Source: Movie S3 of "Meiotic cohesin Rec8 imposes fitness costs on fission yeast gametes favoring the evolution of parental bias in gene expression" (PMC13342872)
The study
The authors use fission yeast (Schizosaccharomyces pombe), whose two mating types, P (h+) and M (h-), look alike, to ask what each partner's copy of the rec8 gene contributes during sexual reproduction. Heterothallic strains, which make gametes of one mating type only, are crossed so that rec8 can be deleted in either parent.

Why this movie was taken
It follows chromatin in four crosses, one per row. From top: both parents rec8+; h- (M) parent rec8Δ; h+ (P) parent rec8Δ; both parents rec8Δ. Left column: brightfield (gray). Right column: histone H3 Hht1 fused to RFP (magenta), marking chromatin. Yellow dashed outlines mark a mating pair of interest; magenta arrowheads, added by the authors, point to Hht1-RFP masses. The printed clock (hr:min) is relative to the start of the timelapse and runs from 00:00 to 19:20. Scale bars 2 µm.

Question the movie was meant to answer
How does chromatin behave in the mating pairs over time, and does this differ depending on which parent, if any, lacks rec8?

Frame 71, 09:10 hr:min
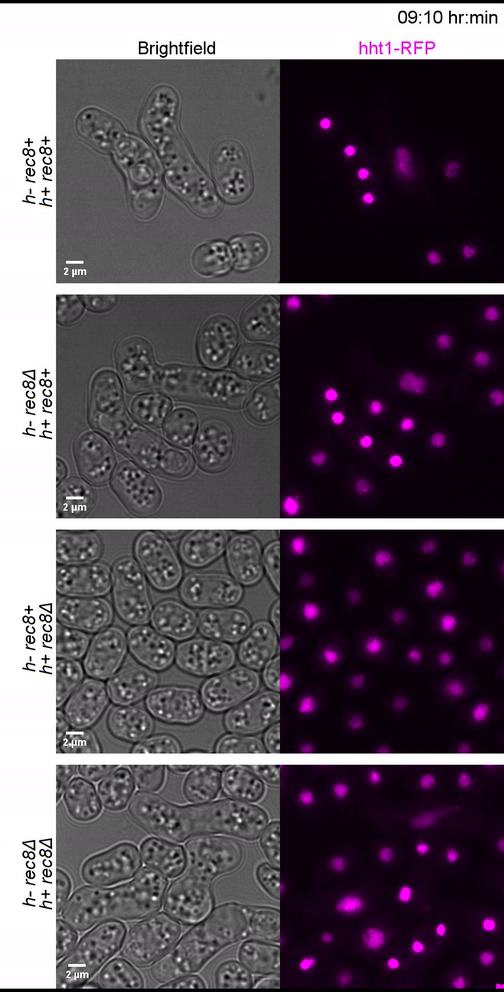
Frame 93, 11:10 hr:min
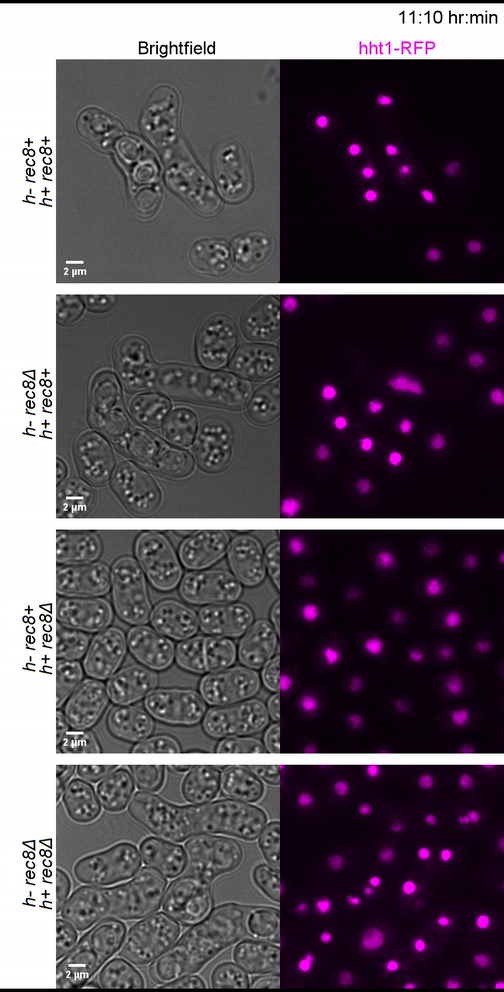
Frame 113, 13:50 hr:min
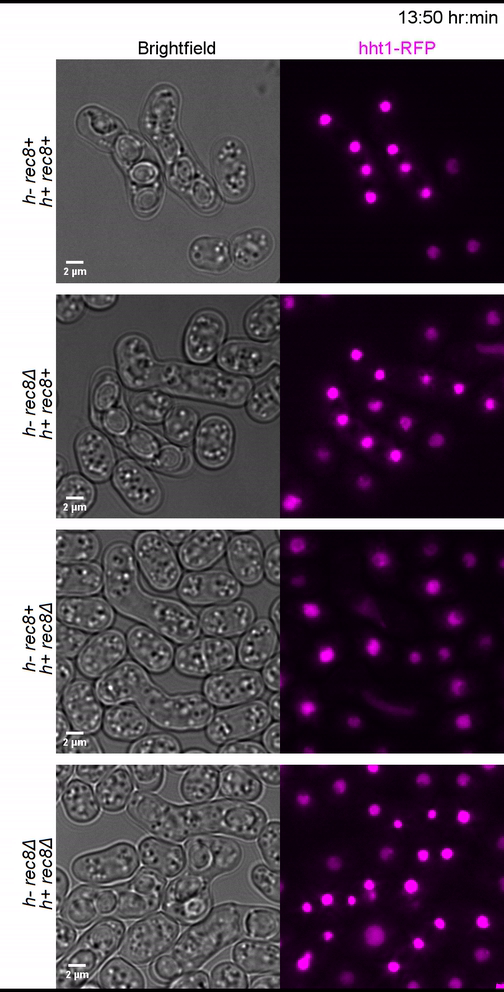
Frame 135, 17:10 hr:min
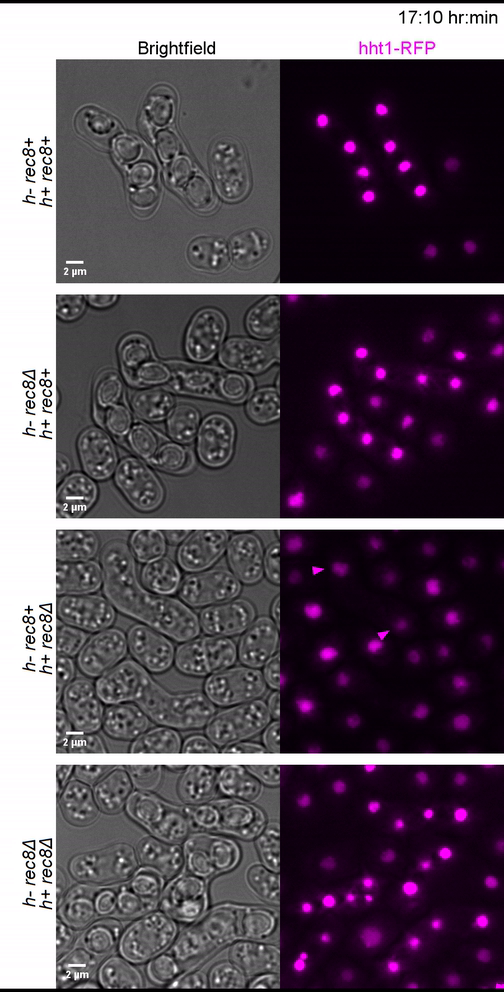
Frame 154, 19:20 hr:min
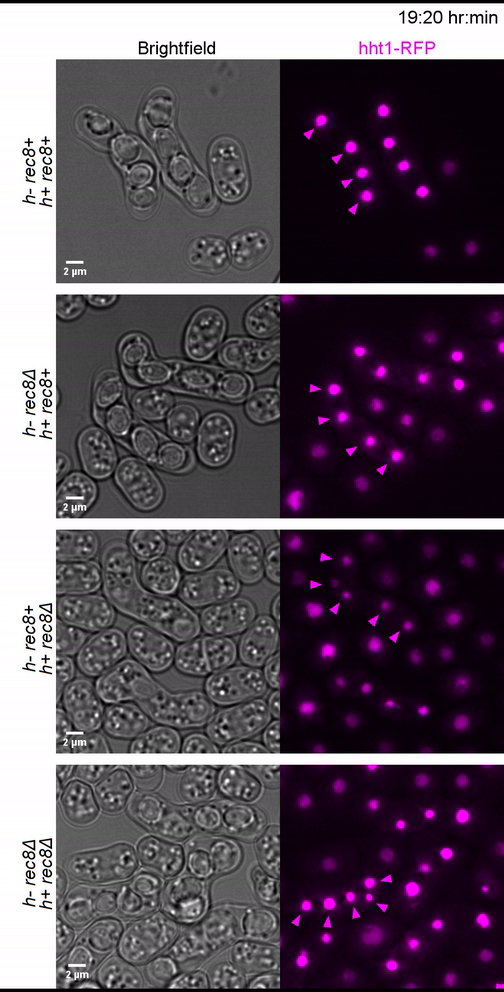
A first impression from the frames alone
Chromatin partition depends on which parent lacks rec8, and the visible error lies on one side of meiosis I. Seen: the P rec8Δ zygote makes two similar masses at 16:50. By 17:40 it has five, about three at one end and two at the other, and all five persist to 19:20. The first M rec8Δ zygote keeps four compact masses. Both zygotes carry one functional allele, so simple gene dosage does not predict a difference. Inference: the P gamete may load or supply Rec8 before nuclear fusion, with M's allele acting too late to compensate. The 3:2 arrangement suggests the fifth mass came from one meiosis I product, a milder and more local failure than in the double mutant. Only two P rec8Δ zygotes divide, so frequency is unknown.

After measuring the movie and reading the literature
Losing the P parent's rec8 disturbs meiosis more
When the P-type parent of a yeast zygote lacks the cohesin gene rec8, chromatin is shared out unevenly more often than when the M-type parent lacks it; the paper counted this itself, and the movie adds only one example zygote with a small fifth clump of chromatin at one end.

What could not be tested comes first. The movie has no centromere or spindle label in these cells and no marker for the P or M end, so it cannot show why the extra mass formed. One test available in the movie came out against part of the idea: the double-mutant zygote has the same 3:2 layout.

Each yeast zygote receives one rec8 copy from each parent. The first reader saw a zygote lacking the P copy make five chromatin masses, three at one end and two at the other, while a zygote lacking the M copy made four. It proposed early supply of Rec8 by the P gamete, and a milder, one-sided failure than in the double mutant.

The observation is real. The upper P rec8Δ zygote divides in two at 16:50, both halves stretch at 17:30, and five masses are present from 17:40 to the end. The fifth mass lies inside the cell, with a smoothed peak of 42-87 over a background of 13-15. The count is 1 of 2 P rec8Δ zygotes, 0 of 2 M rec8Δ and 0 of 2 rec8+.

Three measurements limit what can be said. Meiosis I products look uneven in this zygote (upper share 0.52-0.64), but also in normal ones (0.42-0.45 and 0.56-0.58). A mass in an M rec8Δ zygote was briefly as faint, relative to its siblings, and then recovered, so faintness does not prove that the fifth mass is a single chromatid. And the arrowed double-mutant zygote also divides in two and then shows two masses on one side and three on the other. One-sidedness therefore does not separate the P rec8Δ cross from the double mutant.

The parental difference rests on the paper's counts, not on these few zygotes: 30±5% of P rec8Δ zygotes divide chromatin unevenly against 14±6% of M rec8Δ. The paper also tests the mechanism. The P allele alone gives 75% and the M allele alone 29% of normal Rec8 at S-phase; early expression rescues, expression tied to fusion does not do so efficiently, and delaying S-phase largely suppresses the loss of the P allele. The Movie S3 legend states the contrast itself.

For this one zygote, a chromatid left behind at the second division is a fair inference. Lagging chromosomes at meiosis II are known in pcs1, mde4 and dbl2 mutants. Sisters parting earlier, at meiosis I, is reported by the paper and not excluded. Meiosis without nuclear fusion, known in mal3Δ, is ruled out by the single nucleus seen before division.

Verdict: a true observation whose main meaning is already in the source paper. The added 'milder and more local' reading is not supported.

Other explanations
1. Sisters part at meiosis I, an extra chromatid goes to the upper pole and lags later (about 0.3). For: the paper finds equational meiosis I more often in P rec8Δ (Fig. 2J); upper share 0.52-0.64. Against: rec8+ zygotes read as unequal. Needs a labelled centromere with histone marker; not available.
2. Attachment or cohesion error only at meiosis II (about 0.3). For: the mass first separates then; lagging at meiosis II is known in pcs1/mde4 and dbl2Δ. Same missing test.
3. Broken or bridged chromatin fragment (about 0.2). Not excluded; no bridge is visible at frames 131-138.
4. Neighbour nucleus, noise or encoding artefact (below 0.05). Against: position, signal, persistence.
5. Twin haploid meiosis (below 0.02). Against: a single elongated nucleus before division and 0/100 karyogamy defects in the paper.
6. Strain background rather than mating type (below 0.05). Not testable in the movie. Against, from the paper: the bias reverses in mfm1Δ mfm3Δ and follows the timing of Rec8.
7. Chance for the movie's contrast alone: at rates of 30% and 14%, one in two against none in two is unremarkable.

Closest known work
PMC13342872 (source, opened): same cross, marker, movie, conclusion and mechanism, with counts. Left as new: only the one-sided 3:2 description of one zygote, and that layout is also in the paper's own double-mutant row.
PMC1931489 (opened): pcs1/mde4 mutants have lagging chromosomes in mitosis and meiosis II, mostly single chromatids in mitosis; different genes, no parental effect.
PMC4909299 (opened): dbl2Δ, lagging chromatin at anaphase I and II, imaged with Hht1-mRFP; different cause.
PMC10994779 (opened): Psm3 acetyl-site mutant, about 50% non-disjunction at meiosis II among reductional homologues; no parental test.
PMC3673945 (opened): mal3Δ, more than four spores by meiosis without nuclear fusion; fusion is seen here.
PMC10917647 (search result only): Rec8 phosphorylation and mono-orientation.

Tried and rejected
Unequal meiosis I partition as a hidden parental difference: P rec8Δ 0.52-0.64 and 0.34-0.44, M rec8Δ 0.49-0.51, but rec8+ 0.42-0.45 and 0.56-0.58. Rejected.
Single-chromatid content from signal fraction (1/12 expected, 7-12% measured): rejected, since a mass in an M rec8Δ zygote read 15% before 22%, and some row 2 pixels saturate.
One-sided error as a mark of a milder defect: rejected after viewing the double mutant.
Mass counting in Movie S6 and identifying the P end in row 3: not possible with the markers shown.
Movie S8 as an independent repeat: rejected, no chromatin marker.

